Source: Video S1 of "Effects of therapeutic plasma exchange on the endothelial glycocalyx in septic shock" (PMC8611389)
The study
The authors study adults with early, severe septic shock (high norepinephrine need) who receive a single therapeutic plasma exchange (TPE) against fresh frozen plasma. They measure glycocalyx components and regulating enzymes in blood before and after TPE, and image the small vessels under the tongue.

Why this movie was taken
It is a representative sublingual sidestream darkfield (SDF) recording from one patient, paired with a second recording (Video S2) of the same patient directly after TPE. From the file order this should be the recording before TPE; no label in the two frames seen confirms it. It is a single greyscale view with no dye or fluorescent marker; in SDF imaging, red blood cells appear dark on a paler background. The picture looks as if it was filmed from a monitor, so shifts of the whole view and screen edges may not be biological. The caption mentions white bold arrows marking a region of interest; none is visible in the first or last frame. Frame interval and scale are not stated.

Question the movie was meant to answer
What is the state of blood flow in the sublingual microvessels of this patient at this time point, and does it differ between vessels?

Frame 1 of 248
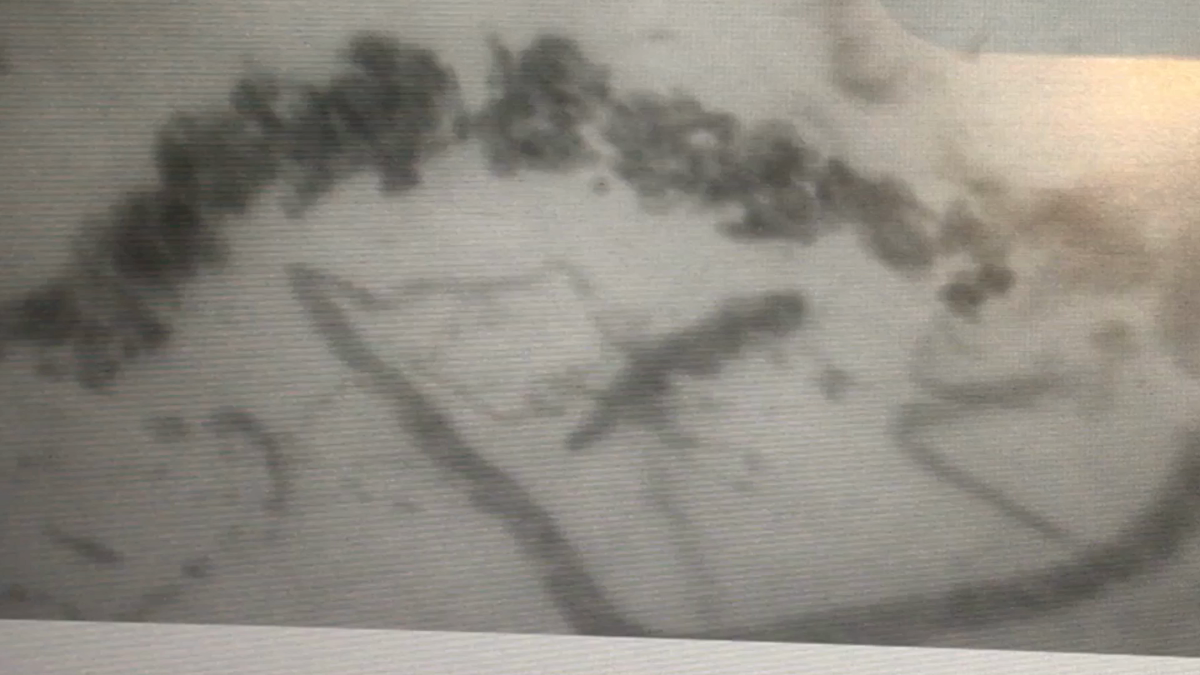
The sublingual mucosa is supplied by a shallow network in which arterioles feed capillaries that drain into wider venules. Haemoglobin absorbs the SDF light, so the dark columns are red cells; vessel walls, plasma and the glycocalyx lining the endothelium are not seen directly. Normally this sugar-rich layer keeps red cells, leukocytes and platelets off the wall and limits leakage. In septic shock, enzymes such as heparanase shed it, and capillary flow often becomes slow, intermittent or absent beside vessels that still run. Plasma exchange is meant to remove harmful mediators and replace protective plasma proteins; the authors' caption places this recording before the exchange, and it asks how the vessels are perfused.

Already the red cells are distributed very unevenly. In the wide arching vessel, probably a venule, they form coarse clumps separated by paler, plasma-rich gaps, which suggests aggregation in slow or stalled blood. The straighter vessel below it and the curved one it approaches hold smooth, continuous columns, as expected where blood moves steadily. Between them, thin capillaries are faint or broken into short segments, so some probably carry few red cells, although leaving the focal plane would look similar. One frame cannot show speed; pressure from the probe could also slow venous flow.

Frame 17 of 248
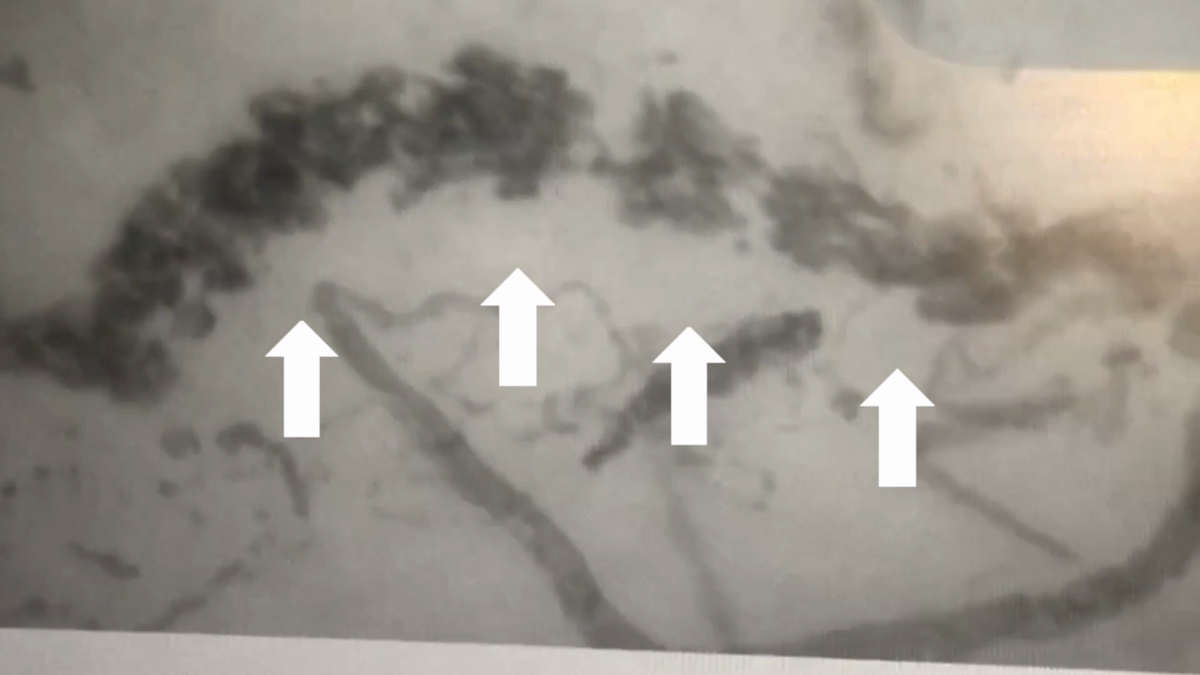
Red cells in the arching vessel are moving, but slowly and as clumps. The same ragged aggregates and the plasma gaps between them stay recognisable while they travel along the arch by roughly one vessel width relative to the neighbouring vessels, which shift only slightly with the whole view. A small isolated dark body beside the clumps travels with them, and the column beyond the arch fills in. This corrects my suggestion that this vessel might be stalled: its flow is sluggish, and the arrows now mark it as the region of interest.

The clumps keep their shape, so shear is apparently too weak to break them. In sepsis, raised fibrinogen and altered red-cell surfaces are known to promote such aggregation, and both are plausible here. These aggregates are not fixed to the wall, although glycocalyx loss cannot be judged directly.

The smooth vessels are slow too. Faint irregularities in the straight vessel's column creep away from its tip toward the curved vessel, at a third to a half of the arch's pace, and those in the curved vessel creep toward the arch's outlet. These streams converge, which supports a venular network. The thin capillaries show no clear red-cell progression; their sharper outlines probably reflect focus.

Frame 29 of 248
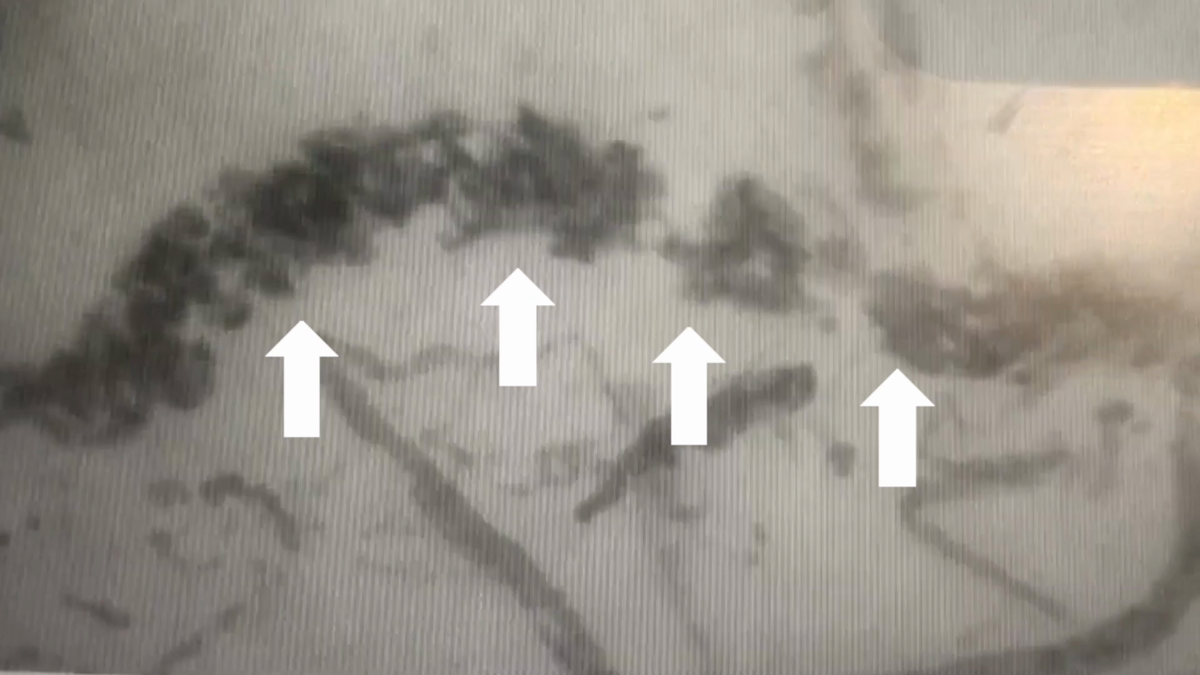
Red cells keep creeping over the arch in one direction, without a visible pause or reversal. After allowing for the drift of the whole view, shared by the neighbouring vessels, the main aggregates advance a little more than half a vessel width, about the same pace as before or slightly slower. Flow is thus slow but continuous over this interval.

The aggregates are cohesive but not rigid. The small central clump keeps its outline and stays tethered to the mass behind it by a thin strand, while the clump ahead moves slightly farther, widening the plasma gap between them. Small pale spaces also open within the large trailing mass. Uneven pull from the flow is probably stretching weak contacts between cells, which fits reversible aggregation better than solid clot, though fibrin would not be visible here.

Flow differs between the neighbours. The faint irregularities in the straight vessel creep on from its tip by nearly one of its own, narrower widths, whereas the short dark segment keeps its outline and internal pattern in place, so its column is stalled or almost so. The thin capillaries still show no clear red-cell progression.

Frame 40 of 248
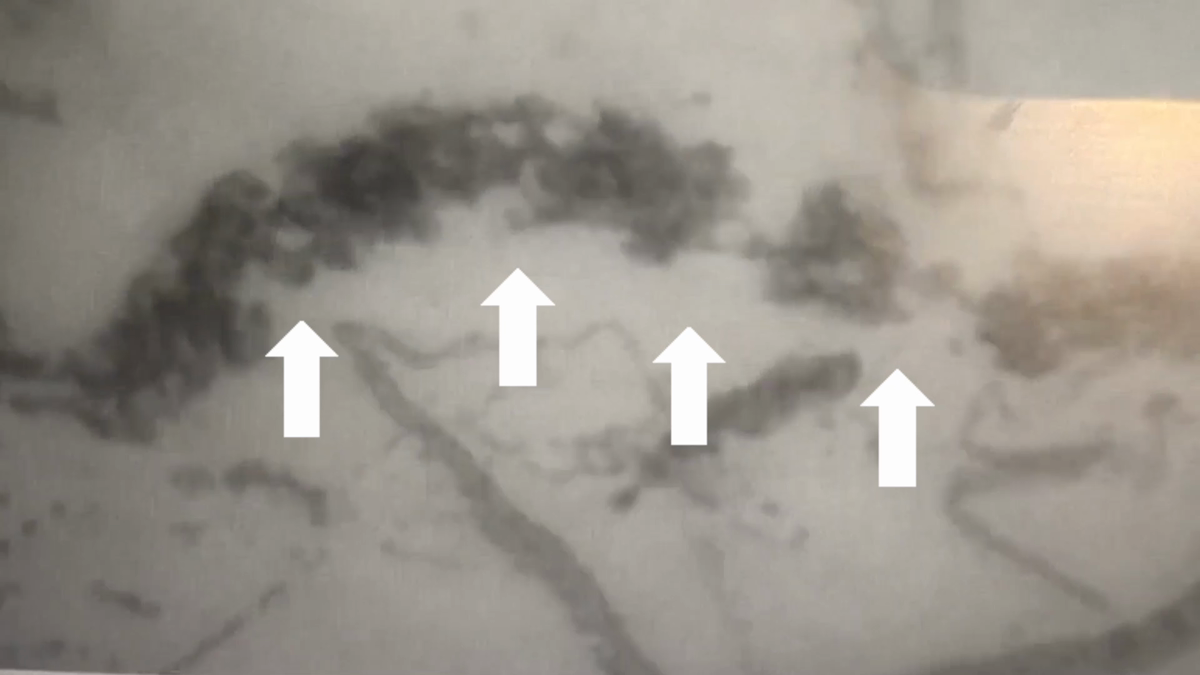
Flow in the arching vessel stays forward but slows, and begins to turn back at the very end. While the neighbouring vessels hold nearly still, the central red-cell clump advances a little over a third of a vessel width. The larger jump in the last frame is shared by every vessel, so it is mostly movement of the whole view and not a surge of blood; the clumps in fact lag about a tenth of a vessel width behind it.

The clumps travel as a train at nearly one pace, with the leading mass again pulling slightly ahead. The strand joining the central clump to the mass behind persists, and that clump keeps the pale opening inside it. These contacts thus withstand the present shear; plasma-protein bridging of red cells is a plausible cause, but cannot be seen.

At the upstream end, the column now shows two strands around a paler space, perhaps a plasma-rich lane or merging tributaries.

The short segment's tapered end looks broken only after the view shifts and blurs, so I would not read this as emptying. The straight vessel's column still creeps away from its tip, slower than the arch. The thin capillaries show no trackable flow.

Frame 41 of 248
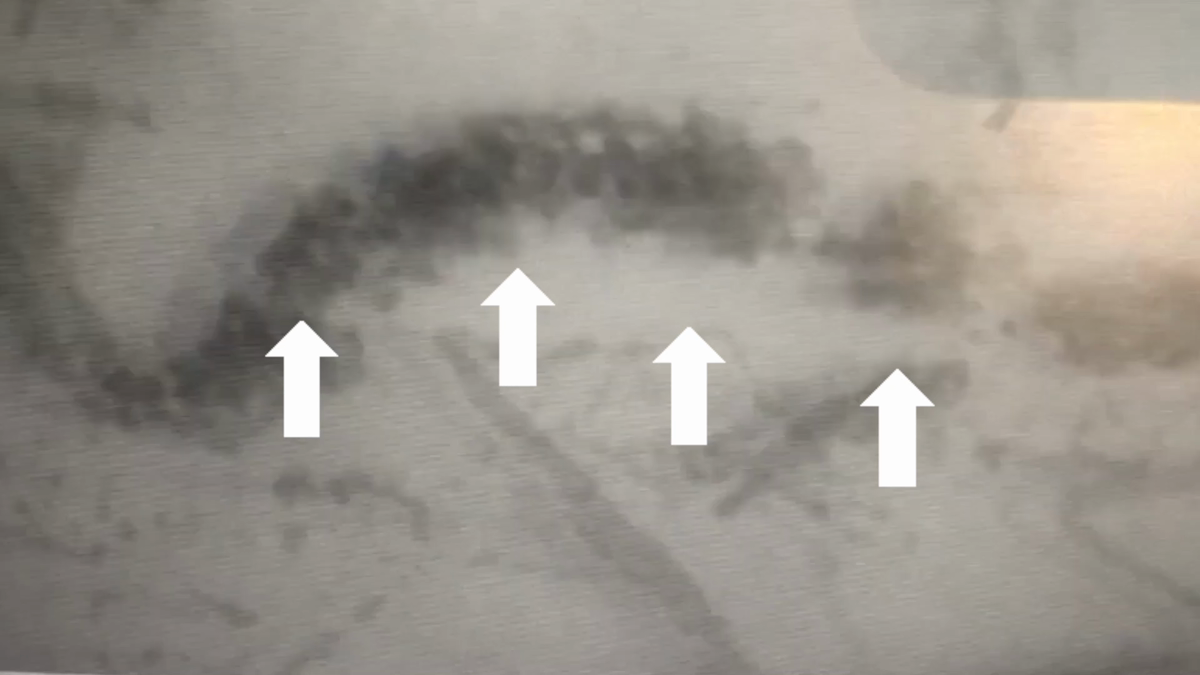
Red-cell clumps in the arching vessel are probably starting to slip upstream. The straight vessel and the short segment jump downstream together because the tissue has moved under the probe, and over this single frame the clumps fall behind by about a tenth of a vessel width at the crown and up to a quarter near the outlet. Blur makes the size uncertain, but the lag continues the one that began in the frame before. Forward flow has therefore at least stopped.

The aggregates keep their order, the plasma gaps between them and the pale openings near the crown of the arch, so nothing suggests they broke apart. The faint second outline along the upstream limb is motion ghosting, not plasma or leaked cells.

The shift brings more upstream tissue into view, where a faint, broad band slopes down to meet the arch. It is probably the vessel feeding the arch or a tributary, which modestly favours the merging-vessel explanation for the two strands seen earlier. The thin capillaries fade as the straight vessel blurs, so this is not evidence that they emptied.

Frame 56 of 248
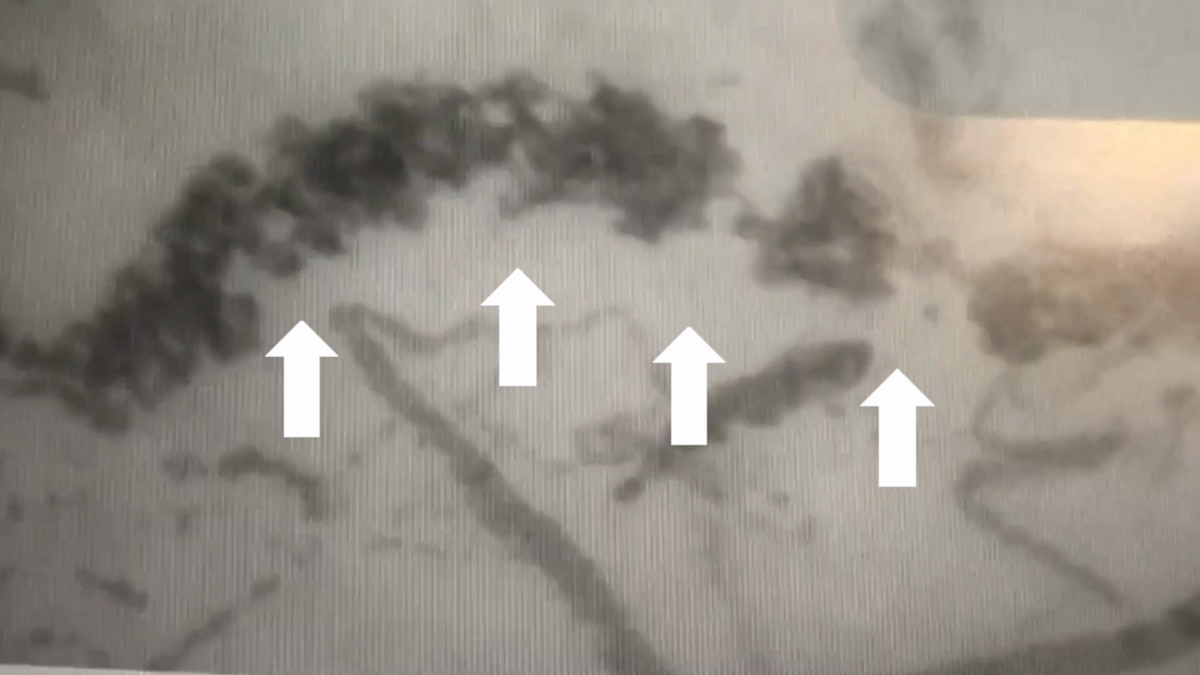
Flow in the arching vessel was to-and-fro: red-cell clumps slipped on upstream, by about a quarter of a vessel width at the crown and more near the outlet, then recovered and ended slightly ahead of where they began. The slip ended before the tissue had returned, and the clumps then moved forward again as the neighbouring vessels slid back. The arch keeps its outline beside its neighbours while the clumps inside it retreat, so this is backflow within the vessel and not drift of the view. "One-way" flow therefore no longer holds. The straight vessel's faint column also halts or retreats slightly, so the disturbance reaches more than one vessel. Such reversal suggests a very small driving pressure, which breathing, cardiac pulsation or probe pressure could overcome; force from an SDF probe is known to slow or stop venular flow (PMC2915944), and tissue sliding under the probe makes this plausible.

The aggregates keep their order, their lobes and the tether to the central clump despite the reversal, so their contacts survive changing shear. The feeding limb, also clumped while in view, bends into the arch, favouring one continuous sluggish path.

With sharper focus, the straight vessel proves to turn sharply at its end into a thin, winding capillary. Red cells fill this capillary more continuously than I suggested, though their movement remains unresolved.

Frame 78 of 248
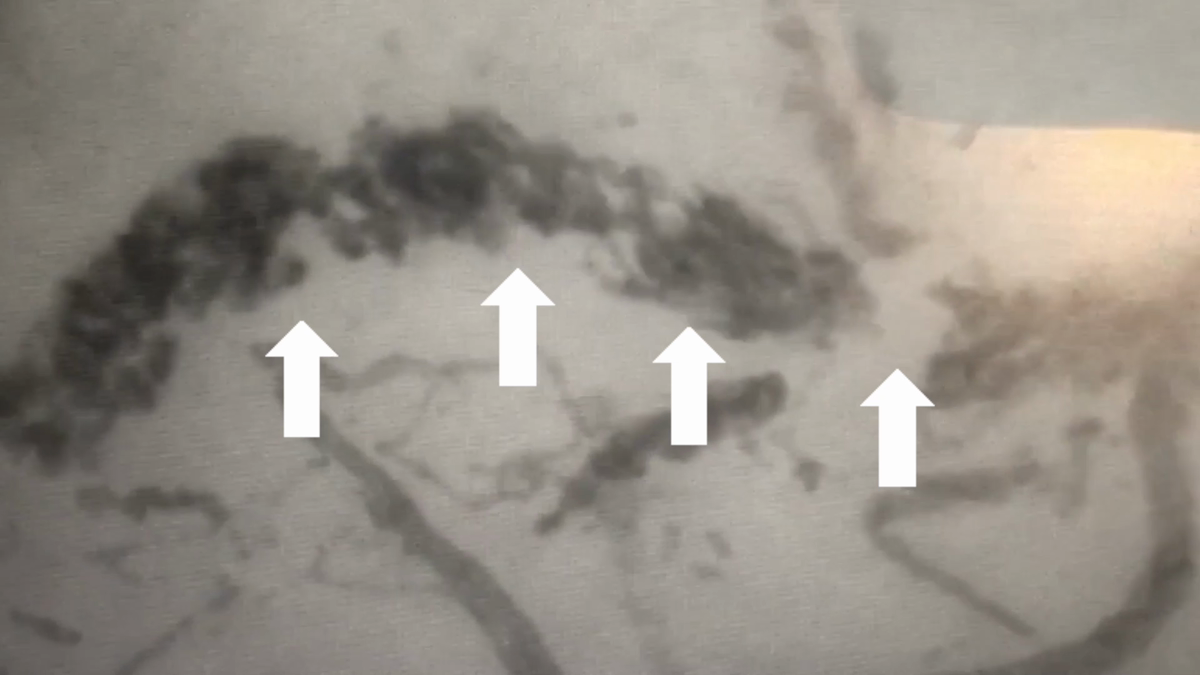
Blood in the arching vessel flows steadily forward again, with no reversal like the last one. After allowing for the drift shared by the straight vessel and short segment, the red-cell clumps advance about one and a quarter vessel widths at the crown and two near the outlet. The pace is only modestly above that of the first frames, though clearly above the slower creep just before the slip. Driving pressure has probably recovered; relief of probe pressure is possible.

The central clump, formerly compact, draws out along the vessel and leaves the arch, while the mass behind also lengthens into a streaked wedge. Their tether thins and is no longer visible as the plasma gap widens, so a bond that survived weaker flow has probably yielded to stronger pull. Motion blur adds to the streaking, but the lengthening favours soft, reversible aggregation over rigid clot. Blood arriving upstream remains clumped, so this flow has not dispersed the aggregates.

A broad vessel coming into view beyond the arch carries a smooth column, reinforcing the vessel-to-vessel contrast in packing. Its faint irregularities move toward the arch's outlet and those of the straight vessel move away from its tip, both slower than the arch. The short segment keeps its lobes in place, so its column is nearly stalled; flow in the capillaries remains unresolved.

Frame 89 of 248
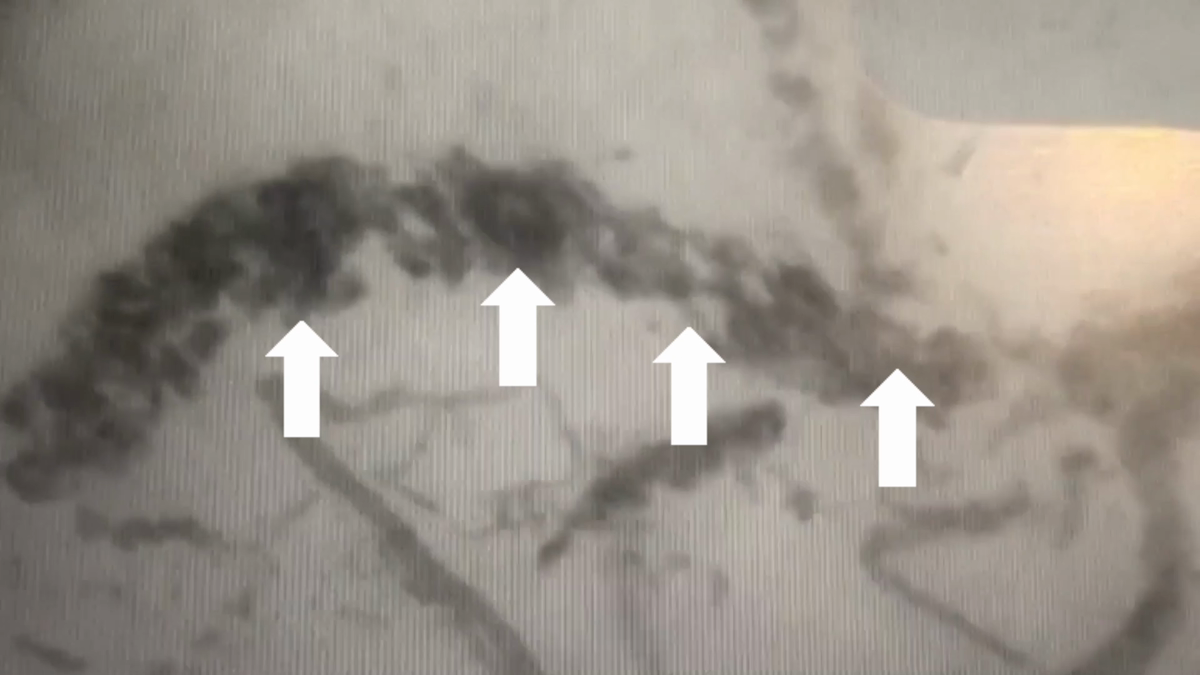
Blood keeps moving forward through the arching vessel, without another reversal. The clumps at its crown advance about half to two-thirds of a vessel width beyond the shared drift, so flow is no faster than in the last interval and possibly a little slower. The recovered flow has therefore persisted without building.

The leading wedge stretches further: its tip travels about one vessel width while its rear roughly keeps pace with the crown, so it becomes longer and narrower. Blood near the outlet is probably drawn along faster as the vessel narrows toward a confluence with the curved vessel. Faint red-cell material now partly fills the plasma gap ahead. At the crown, the dark clump and its smaller perforated neighbour keep their shape, so deformation is local and aggregation persists.

A side vessel descending toward the outlet shows separate dark clumps, so uneven red-cell filling is not confined to the arch. These clumps creep toward the outlet at about a quarter of the arch's pace, so the side vessel drains there too. The smooth straight and curved vessels also move slowly, toward the same outflow; the capillaries remain unresolved.

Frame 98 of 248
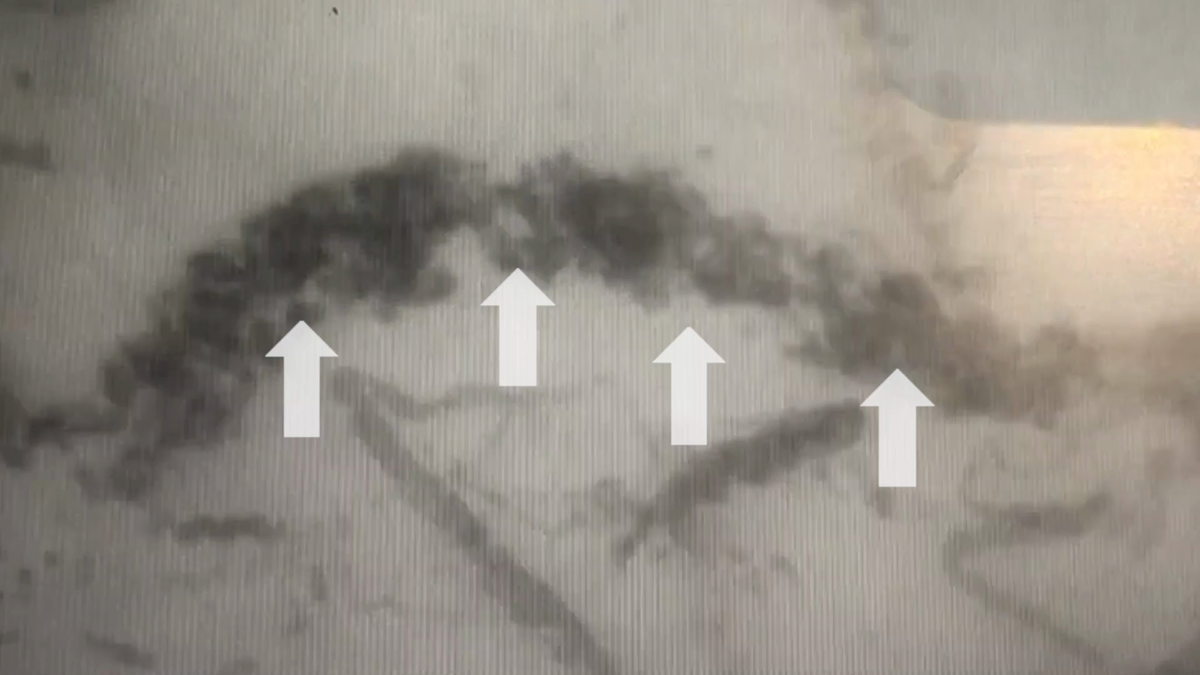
Forward flow in the arching vessel holds its pace at first, then turns back upstream. While the tissue is almost still, the red-cell clumps gain about a third of a vessel width, as fast as before. Then the straight vessel, the short segment and the capillary bend slide downstream together, and the clumps fall behind by about 0.15 vessel width at the crown and 0.3 near the outlet. Flow therefore reversed abruptly rather than fading, which fits a small driving pressure that tissue sliding under the probe, or whatever moves the tissue, can overcome.

The leading wedge no longer lengthens clearly, as expected once the pull has eased. The crown clump, its perforated neighbour and the lobed mass behind keep their order, so the turn has not dispersed the aggregates.

The shift exposes the upstream bend, where a narrow bridge of red cells links the arch to its clumped feeding limb. Smoothing of the short segment and fading capillaries reflect blur, not a change in perfusion.

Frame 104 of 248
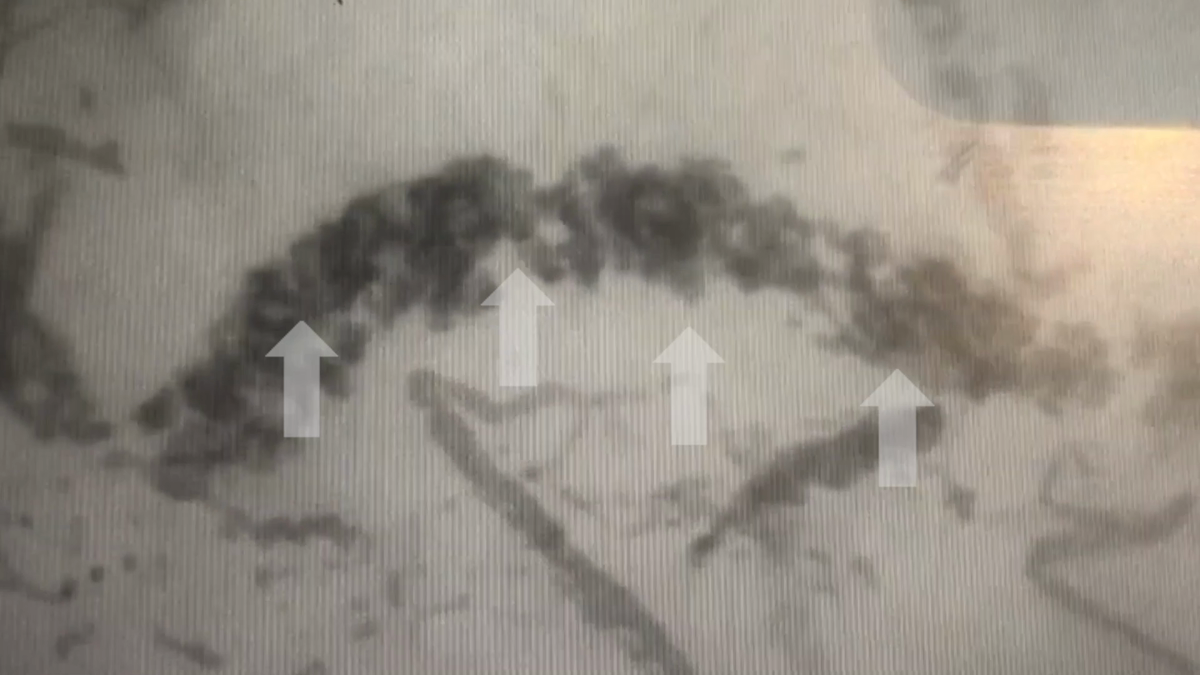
Blood in the arching vessel continues its second upstream slip. While the straight vessel, the short segment and the capillary bend all slide together, the red-cell clumps from the crown to the outlet lag by about a third to half of a vessel width. Most of the lag develops during this slide; once the tissue settles, the clumps are nearly still. The arch's outline stays in place beside its neighbours while the clumps retreat inside it, so this is real backflow and not an effect of vessel depth. The straight vessel's column comes to a near halt as well. The slip began some 56 frames after the first and again with a tissue slide. Very low driving pressure is overcome either by probe pressure or by a shared cause such as breathing, which is known to alter venous return (PMC10394627).

Sharper focus shows the aggregates as porous networks of small lobes and plasma-filled openings. Their order survives the reversal, which fits soft, reversible red-cell aggregation.

Upstream, the foot of a broad, clumped limb turns sharply into the arch, and a pale, probably plasma-rich gap lies at this bend. This favours one continuous path over merging tributaries.

